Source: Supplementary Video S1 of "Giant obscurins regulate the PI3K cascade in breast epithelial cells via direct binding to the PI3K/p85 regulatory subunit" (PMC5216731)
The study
The authors use MCF10A cells, a non-tumorigenic human breast epithelial line, stably depleted of giant obscurins (very large cytoskeletal proteins) by shRNA, and test what PI3K signalling does in their growth, migration and invasion.

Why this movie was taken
It is part of the single-cell migration assay. All cells shown are obscurin-knockdown. Four pairs of panels show collagen I-coated PDMS microchannels 50, 20, 10 and 6 µm wide (left to right), all 10 µm tall. In each pair, the left is vehicle control (VC, DMSO) and the right is 25 µM LY294002, a PI3K inhibitor. A serum gradient serves as the chemoattractant; its source is the top-most inlet of the device. Phase contrast, no fluorescent marker; grey background differs between panels. Images are 10.5 min apart, with a printed clock from 00:00 to 08:13 (h:min). Scale bar 50 µm.

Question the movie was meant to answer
Does inhibiting PI3K affect how single obscurin-knockdown cells migrate in the channels, in speed or directional persistence, and does this depend on channel width?

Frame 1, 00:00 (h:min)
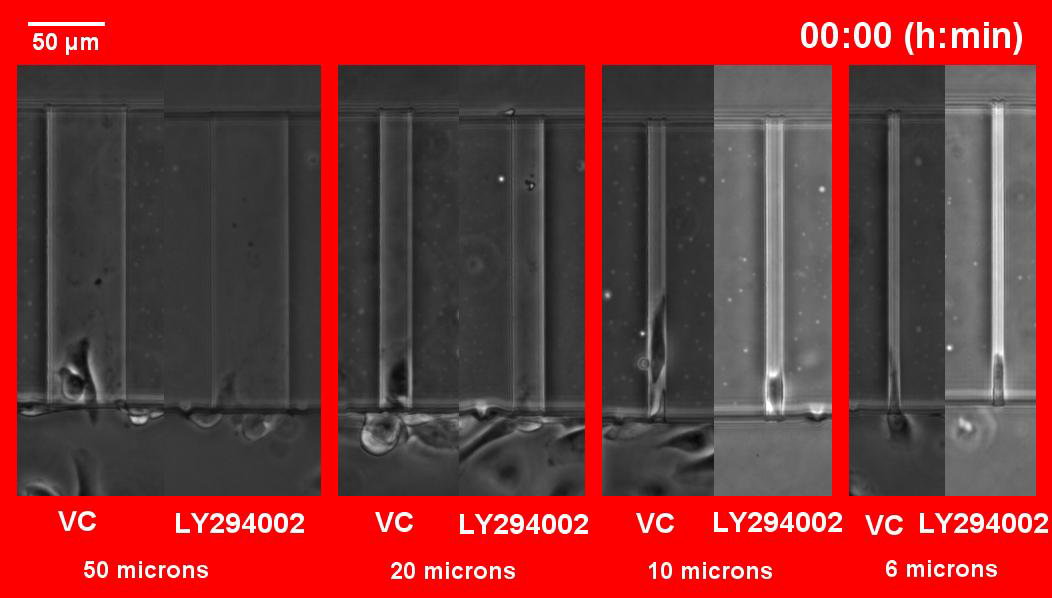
These obscurin-depleted MCF10A breast epithelial cells are poised at the start of a chemotactic run, having spread on the floor of the seeding reservoir and begun entering collagen-coated channels that lead to serum about 190 µm away. A cell normally crawls by pushing out an actin-rich front, gripping collagen through integrins and pulling its rear along with myosin. In many cell types, PI3K makes PIP3 at the membrane facing the attractant, feeding Rac and Akt signalling that supports protrusion; LY294002 blocks that step. In other work, obscurin loss raised motility in these cells while roughly halving RhoA activity (PMC4226704), so the experiment asks whether that motility needs PI3K. Width adds a second test: in 50 µm a cell can spread and turn, whereas in 10 or 6 µm the walls impose an axis and may substitute for internal polarity cues.

At time zero, most leading cells sit just inside the entrances. In the 50 µm control, a rounded cell lies beside an elongated one whose rear is still in the reservoir. The 10 µm control cell is already stretched to roughly 75 µm, while its inhibited counterpart is a compact plug of about 30 µm. The 6 µm control cell still trails its rear into the reservoir, and inhibited cells in the wide channels show only faint processes inside. These starting differences say nothing yet about speed or persistence.

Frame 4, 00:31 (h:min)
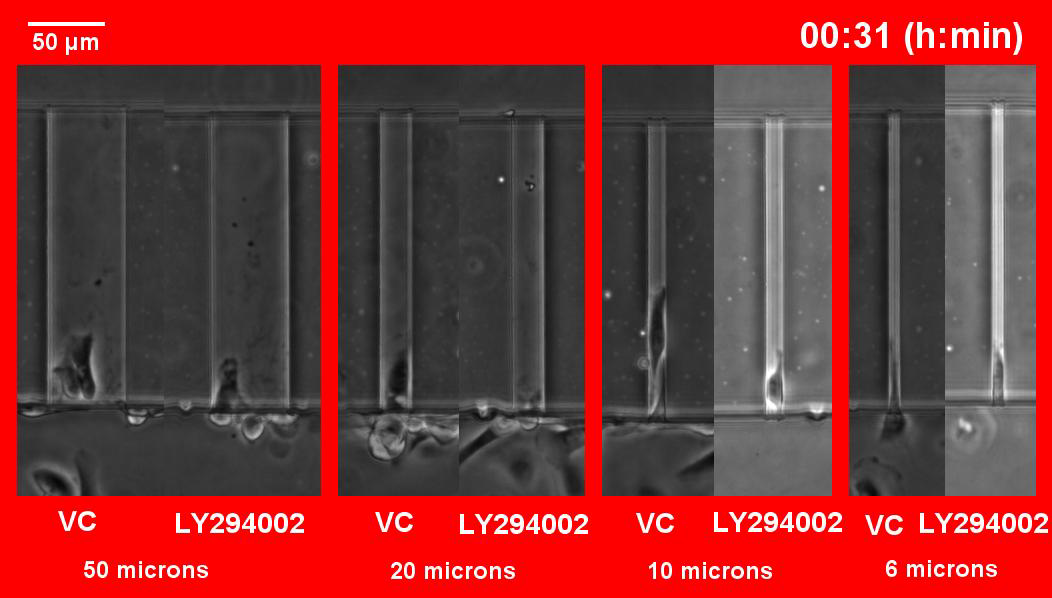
The cells are mostly extending and reshaping: fronts gain up to about 15 µm in 31 minutes. PI3K-inhibited cells can still protrude. In the 50 µm channel, one pushes its process roughly 10 µm farther and broadens the tip, and the 10 µm plug sends a tapered tip about 15 µm along one wall. Actin assembly driven by integrin adhesion or residual Rac activity could probably support this without much PIP3, though incomplete inhibition is also possible.

Among controls, one body is already moving. In 50 µm, the elongated cell draws its rear about 15–20 µm out of the reservoir and into the channel while its front gains only a few micrometres, so rear release leads here. The rounded cell beside it loses its bright edge and flattens against it, probably as new adhesions to collagen spread it. The 10 µm cell gains only about 5 µm at its front, with its tail still reaching the entrance. The 6 µm cell's bulk remains in the reservoir, suggesting that squeezing in the body, perhaps including the nucleus, is limiting.

The faintness of the 50 µm inhibited cell at time zero was partly poor image contrast.

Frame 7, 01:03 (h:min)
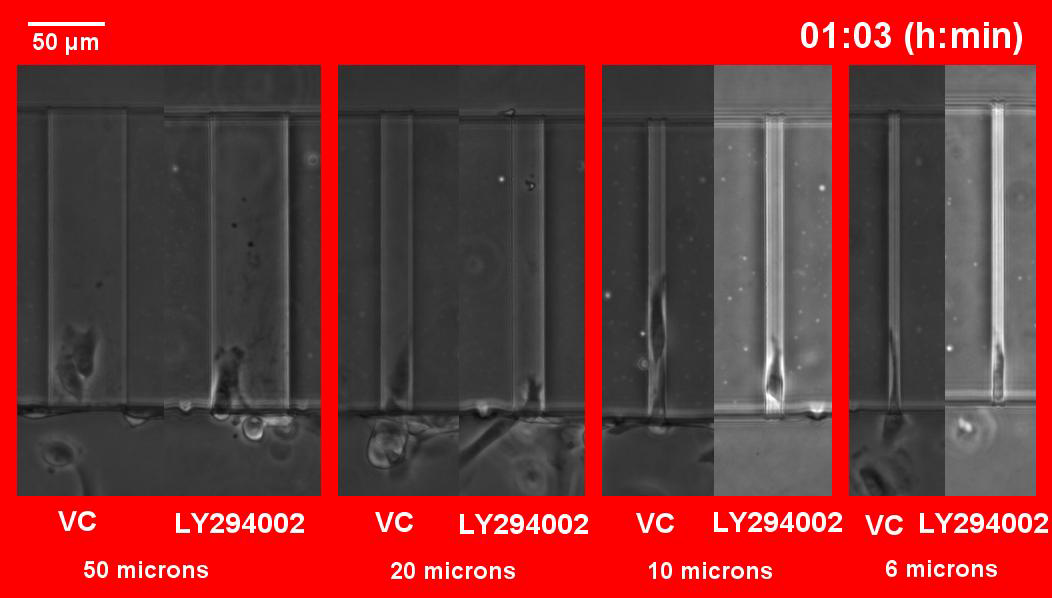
The leading cells are still mainly building fronts, and PI3K inhibition does not prevent channel entry. A treated cell at the 20 µm entrance extends most, sending in a process that grows steadily to about 20 µm and ends in a small fork. The treated 50 µm cell spreads a broader, lobed front, and the treated 10 µm cell stretches from a plug into a spindle. Protrusion therefore persists under the drug, probably through PI3K-independent or residual Rac activity, though the lobes alone do not show lost directionality.

Among controls, the elongated 50 µm cell keeps moving: its rear climbs about 15 µm and its front about 5 µm, so it shortens and begins to leave the flattened cell beside it. The 6 µm control's front gains only about 6 µm while its bulk stays in the reservoir, consistent with the bulky part, perhaps the nucleus, resisting the squeeze. The 20 µm control tapers along one wall, and the 10 µm control gains under 10 µm. The treated 6 µm cell barely moves. Control panels lose contrast, so their fading is not evidence of thinning. No consistent drug effect on speed is visible yet.

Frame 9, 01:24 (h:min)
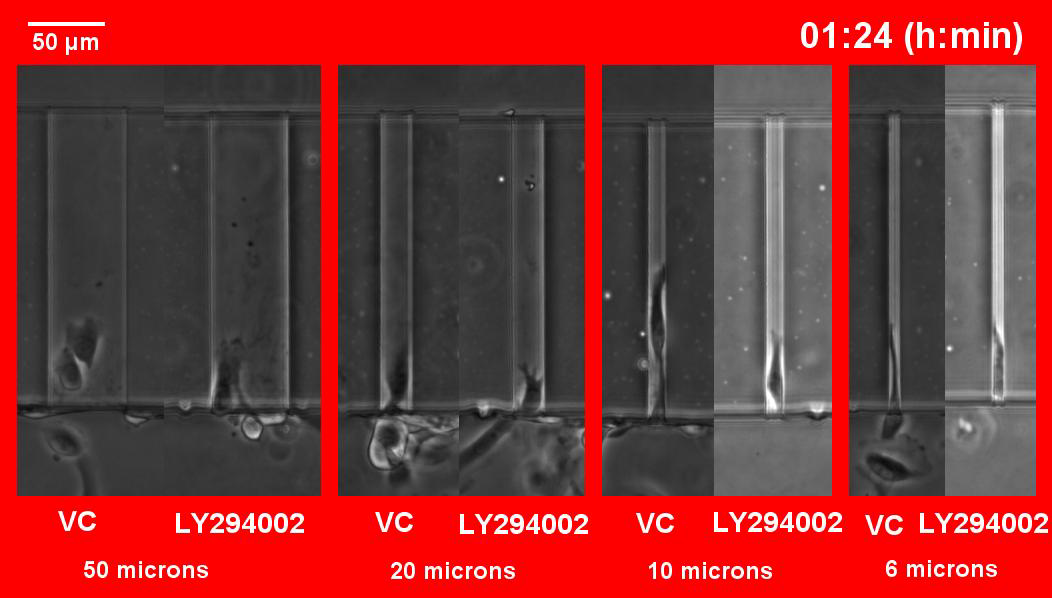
The cells are still polarising and pulling on their anchorage rather than cruising, and the treated cells continue to protrude. The clearest drug-treated change is in 20 µm, where the front steadily gains about 8 µm and its fork spreads into separate prongs as the cell base broadens toward the opposite wall. Competing actin protrusions could produce this branching, possibly because weak PIP3 signalling fails to favour one front, but one cell cannot establish that. The treated 6 µm cell also pushes out a slim tip, while the treated 10 µm spindle barely advances.

Among controls, the two 50 µm cells part: the leader keeps a broad, ragged front and draws its rear up about 8 µm, while the follower becomes a separate oval that hardly advances. The 10 µm cell gains about 5 µm, its thin tail still reaching the entrance, so rear release probably limits it. The 6 µm cell's front nearly stalls while its reservoir portion shortens slightly, suggesting that its rear is starting to be drawn in; a second cell approaches behind it.

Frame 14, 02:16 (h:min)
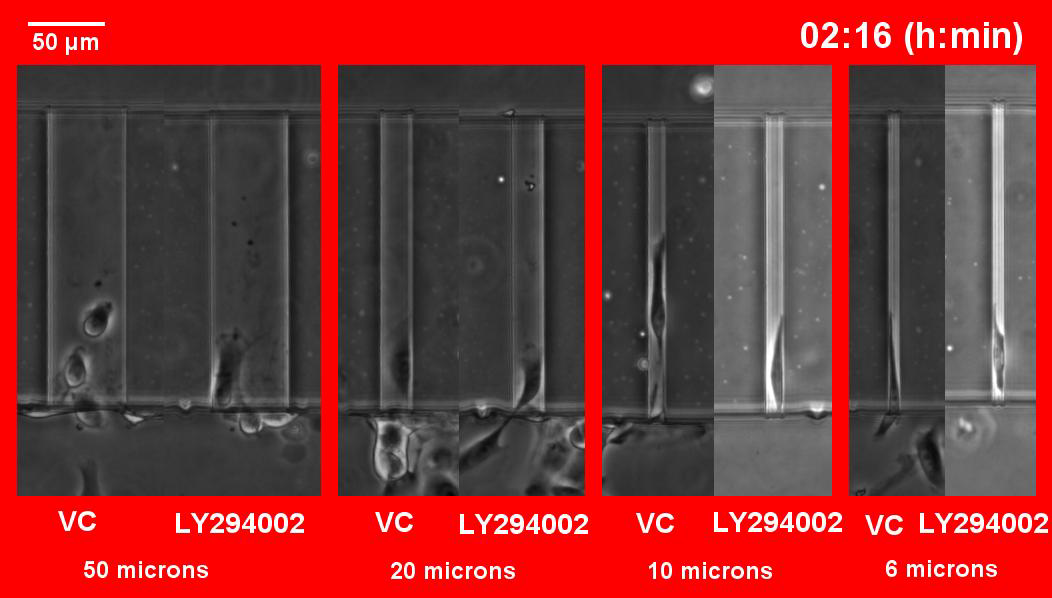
Fronts are now being converted into body movement, most clearly in controls, while PI3K-inhibited cells keep protruding but mostly stay anchored at the entrance. In 50 µm, the leader contracts into a teardrop and advances about 15 µm, opening a gap from the follower, which barely moves, and a third cell reaches the entrance. The 20 µm control withdraws its rear roughly 10 µm into the channel, consistent with adhesion release and myosin contraction. The 10 µm control's front gains about 15 µm while its long tail breaks, leaving a dark segment near the entrance. The 6 µm control thins its reservoir portion, and the cell that approached it turns aside.

Under LY294002, the 20 µm cell's fork resolves within about 20–40 minutes into one spindle, weakening the idea that inhibition leaves competing fronts unresolved. The 10 µm front gains about 10 µm from a fixed rear, the 6 µm cell lengthens its slim tip by a similar amount, and the 50 µm cell advances little. Slower translocation is possible, but single cells cannot establish it.

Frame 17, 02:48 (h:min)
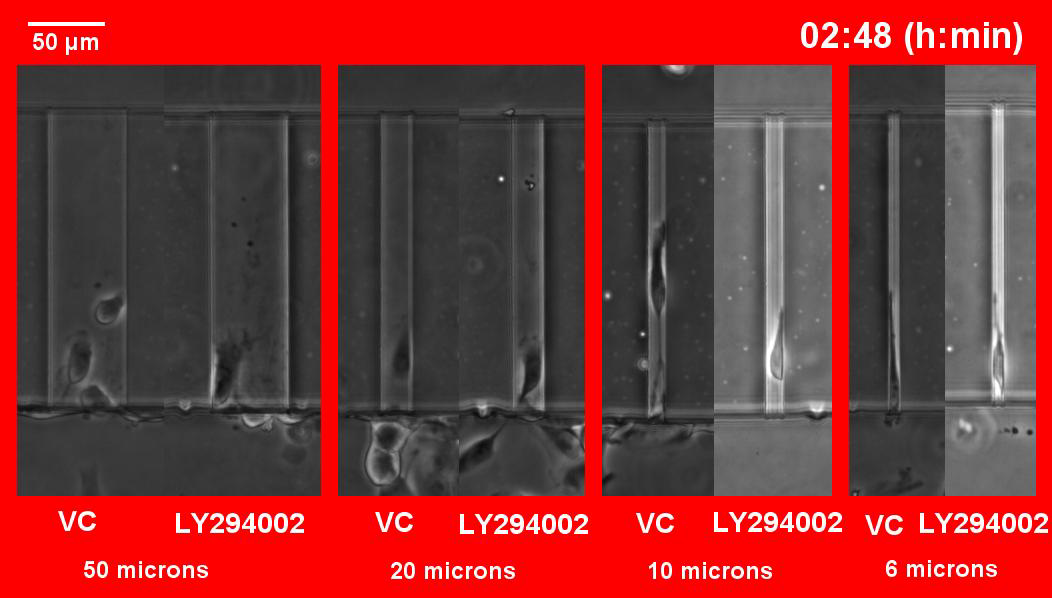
The PI3K-inhibited cells are now releasing their rears, so my reading that they stay anchored at the entrance holds less well. The treated 10 µm wedge becomes a teardrop within about 20 minutes: its rear pulls roughly 20 µm off the entrance while its front gains under 10 µm. The treated 20 µm cell breaks its thin link with the cell behind and shortens from the rear, its front nearly still. Rear release can evidently proceed under the drug. In other work, obscurin-depleted MCF10A cells had reduced focal adhesions and traction (PMC5589558), so weak grip may help as much as myosin pulling. The treated 6 µm cell mainly extends a slim tip, and the 50 µm one stays put.

Among controls, the 10 µm leader gains about 10 µm and pulls its remaining tail into a clean taper, leaving small dark patches on its track, probably shed tail fragments. The 6 µm control draws in most of its reservoir portion as its front advances about 12 µm. The 50 µm leader veers toward a side wall, a turn only wide channels permit, while the 20 µm control creeps forward.

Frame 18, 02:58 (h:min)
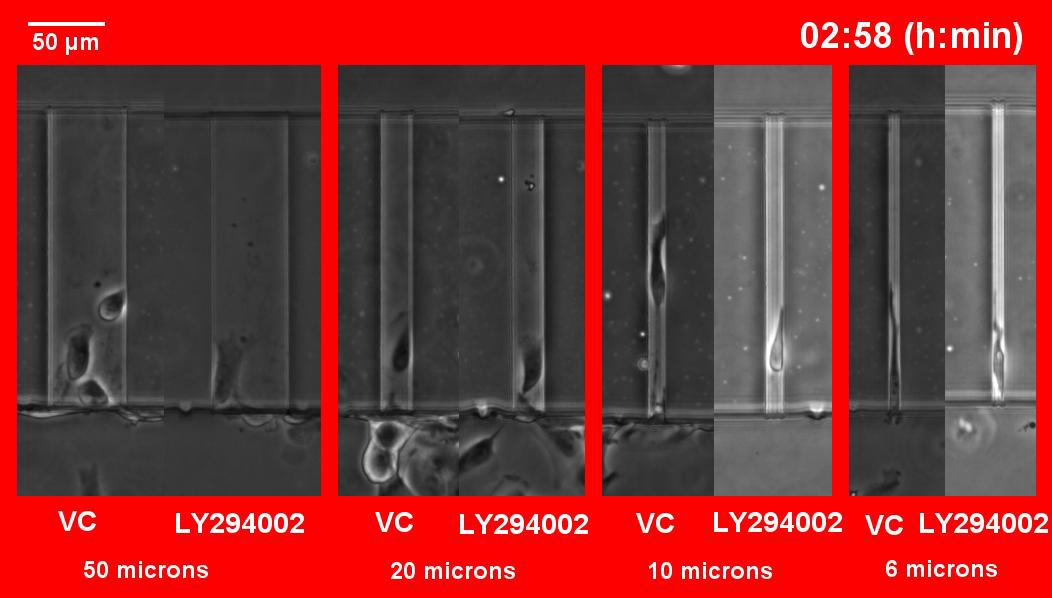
The control cells are gaining ground in small steps, and the wide channel shows what confinement otherwise prevents. In 50 µm, the control leader anchors a pointed end to the side wall while its rounded body stays at nearly the same depth, so adhesion to the collagen-coated wall has probably captured its protrusion and turned it across the gradient. Behind it, the follower elongates up the channel and the third cell brings more of its body inside, touching the follower, so contact could also influence their movement.

The 20 µm control sends a slim process forward as its body advances about 5 µm. The 10 µm leader shifts front and rear by roughly 4–5 µm, consistent with coordinated protrusion and release. Under LY294002, the 10 µm teardrop still draws its rear up about 5 µm with little gain in front, so contraction outpaces protrusion. The other treated cells barely move; the 50 µm one fades through lost contrast, not retraction.

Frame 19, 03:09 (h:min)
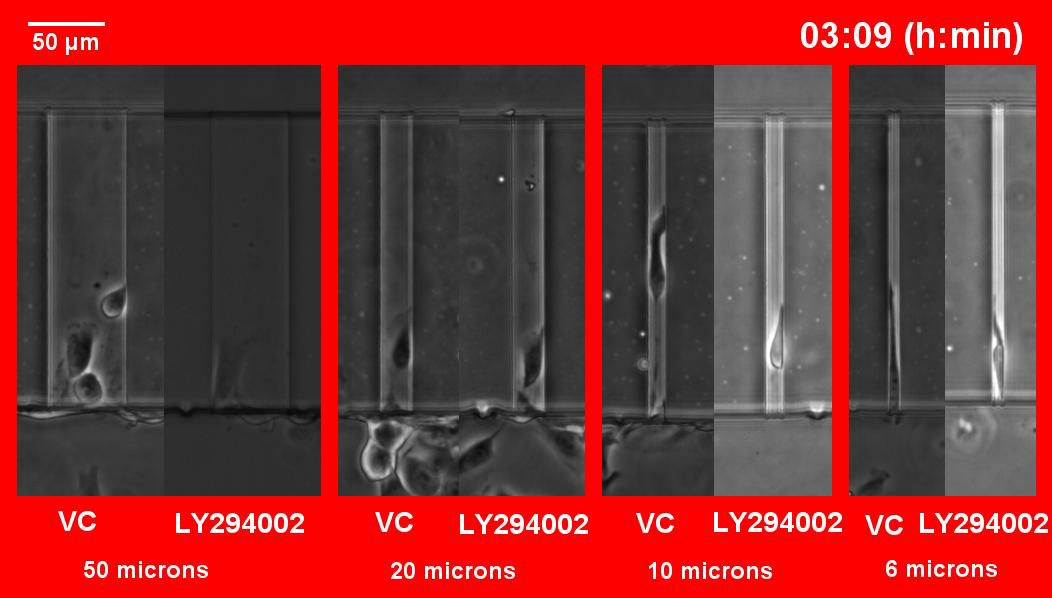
The control cells in the wide channel are changing their grip rather than gaining much ground. The third cell, angular and stretched near the entrance ten minutes ago, pulls in its corners and rounds up just inside, still touching the follower. Losing adhesions while cortical myosin tension persists would produce this; contact with the follower may contribute, and one rounded cell is not evidence of division. The follower keeps a broad, ragged front with little advance, and the leader remains pinned to the side wall.

In 10 µm, the control leader moves up another 3–4 µm, while the dark patches on its track stay small and stationary, as expected of shed tail fragments. The 6 µm control's front gains a few micrometres.

Under LY294002, the 20 µm cell extends a slim tip along the wall by roughly 5–7 µm, and the 6 µm cell draws into a narrower spindle, so protrusion continues. The 10 µm teardrop moves only 2–3 µm. Poor contrast hides any movement of the treated 50 µm cell.

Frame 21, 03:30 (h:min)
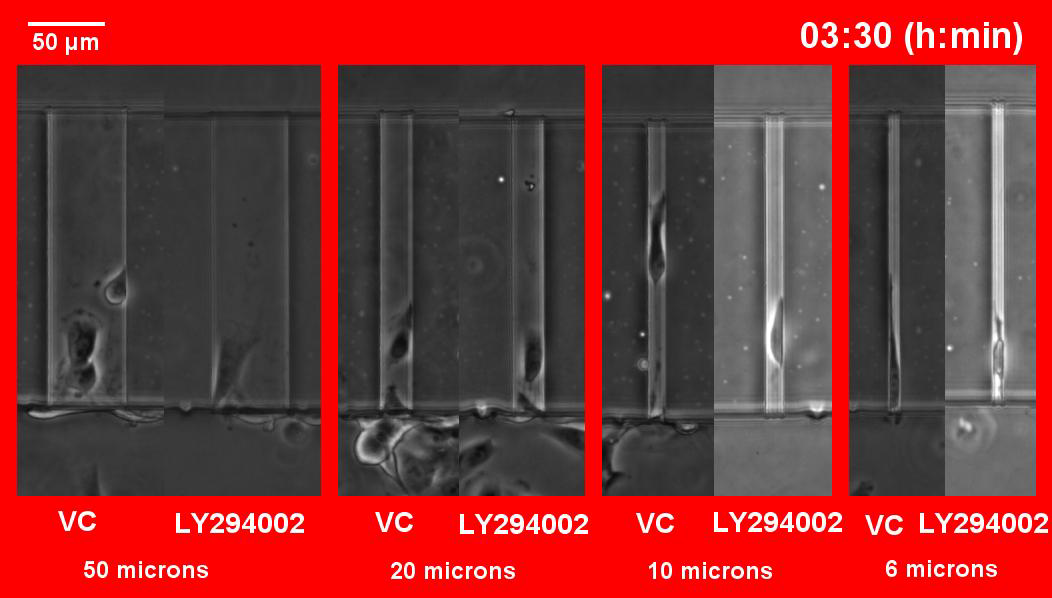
The control cells are now coupling front and rear well enough to travel, while the treated cells mostly change shape. In 10 µm, the control leader's front and rear both advance about 10 µm in 21 minutes, as expected if protrusion and rear release keep pace. In 50 µm, the leader climbs about 10 µm while holding the side wall, so wall contact has become a track and my reading that it was pinned no longer holds. The third cell flattens again beside the follower, making its rounding a brief loss of grip rather than division. In 20 µm, the control extends its slim process farther, with another cell wedging in behind.

Under LY294002, the 6 µm cell draws its tip back and its body becomes oval, and the 20 µm cell shortens into a compact oval; their protrusions probably lost adhesion or actin support. The 10 µm teardrop becomes a wall-hugging spindle, its front gaining about 5 µm. Recovered contrast shows the treated 50 µm cell still fanned out and anchored at the entrance.

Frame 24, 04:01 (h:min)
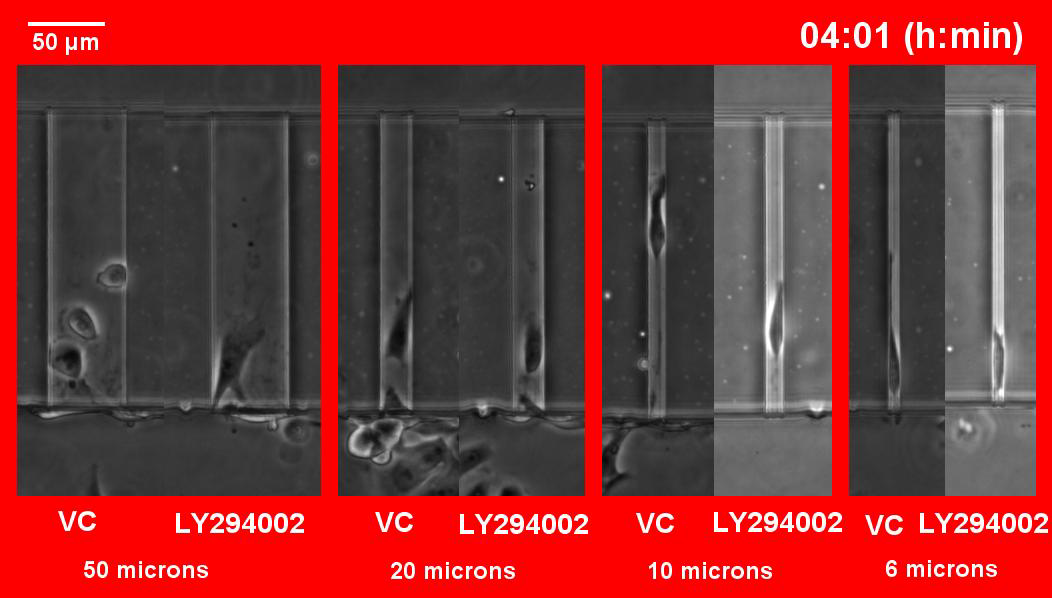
The control cells in the wide channel break contact and reset their grip, while confined controls convert protrusion into travel. In 50 µm, the follower pulls in its ragged front, shrinks to a compact oval and leaves the third cell, which shifts toward the opposite wall. Adhesion loss plus cortical contraction would do this; contact inhibition of locomotion is possible but unproven. The leader climbs about 5 µm, then withdraws its pointed wall process and rounds up, so the wall was only a temporary track.

In 10 µm, the control's rear rises about 17 µm while its front gains roughly 10 µm, so strong rear retraction shortens the cell. In 6 µm, the granular, bulky part of the control cell clears the entrance at about 03:40 and its slim front gains about 15 µm, so the body has now been squeezed in.

Under LY294002, the 10 µm spindle's front gains about 12 µm but its rear only about 7 µm. The 20 µm oval creeps up about 5 µm and the 50 µm fan stays anchored. The 6 µm cell elongates backward, its body settling about 10–15 µm toward the entrance again, so its earlier extension was not converted into travel.

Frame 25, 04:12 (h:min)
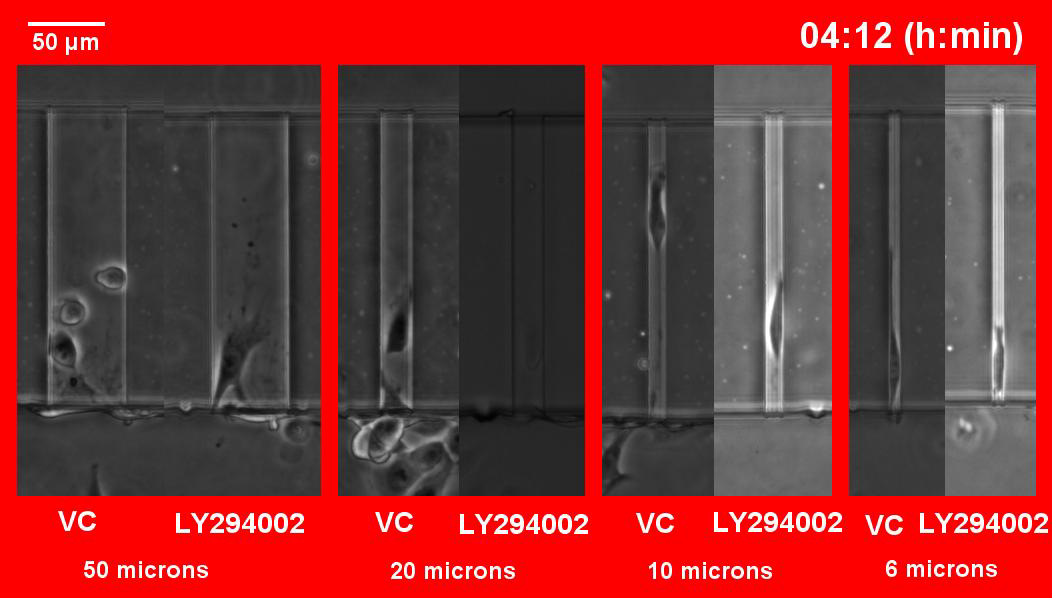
The confined controls keep moving, while cells in the wide control channel stay mobile but rounded. In 10 µm, the control leader's front and rear both advance about 6 µm, so protrusion and rear release are balanced again after the rear-led shortening. In 50 µm, the follower rounds up yet shifts roughly 10 µm up and toward the side wall, and the third cell elongates behind it, so rounding here does not mean arrest. They stay close, which makes a lasting contact-repulsion response less convincing. The leader remains rounded and slips back slightly, probably because it lacks a gripping front.

In 20 µm, the control's slim process thins to a faint tip as its body compacts and its rear rises about 3 µm, while the cell behind spreads about 10 µm up the opposite wall.

Under LY294002, the 10 µm front gains at most about 5 µm and the 6 µm cell hardly moves. The 50 µm fan stays anchored. Lost contrast hides most of the 20 µm cell, though its faint outline remains in place.

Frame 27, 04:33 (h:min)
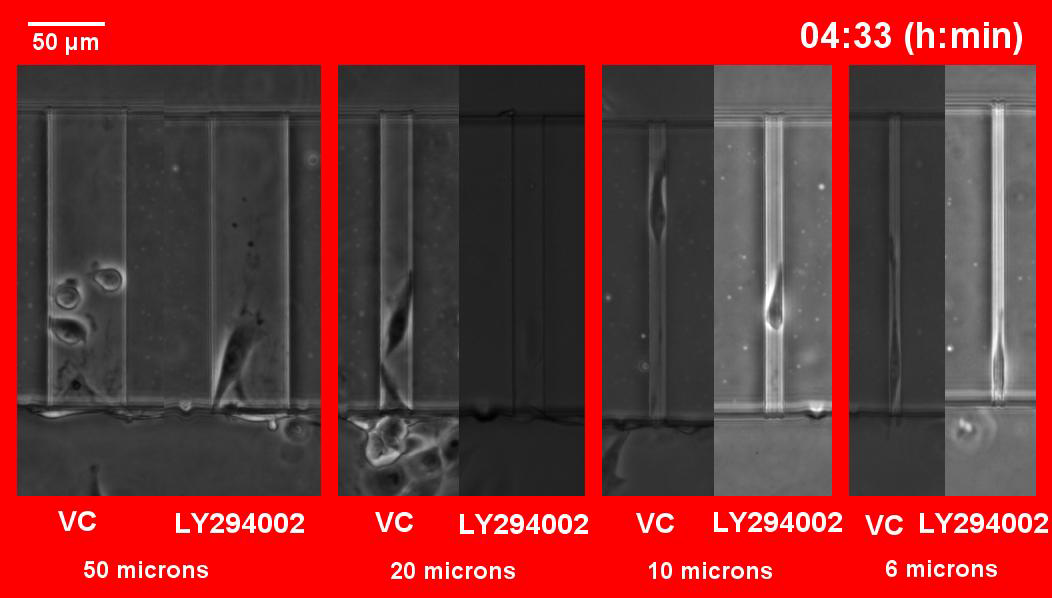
In the 10 µm channels, both cells keep moving, and the treated one shows that PI3K inhibition spares rear retraction. It again becomes a teardrop, hauling its rear up about 18 µm in 21 minutes while its front gains only about 5 µm. This second stretch-then-contract cycle suggests inchworm-like movement, probably powered by Rho-driven myosin. The control leader's front gains about 10 µm and its rear about 5 µm, so slower translocation under LY294002 does not hold at every moment.

In 50 µm, the control follower and third cell climb about 10–12 µm along the side wall, staying close as the third turns across the channel; a spread cell behind them becomes clearer. The leader stays rounded and stalled. The treated fan narrows into a more elongated body but keeps its base at the entrance, so it polarises without releasing.

The 20 µm control stretches into a slanted spindle, its front gaining roughly 10 µm, while the cell behind thins into a strand that nearly meets its tail. Both 6 µm cells mainly extend slim fronts. Poor contrast leaves the treated 20 µm cell unresolved.

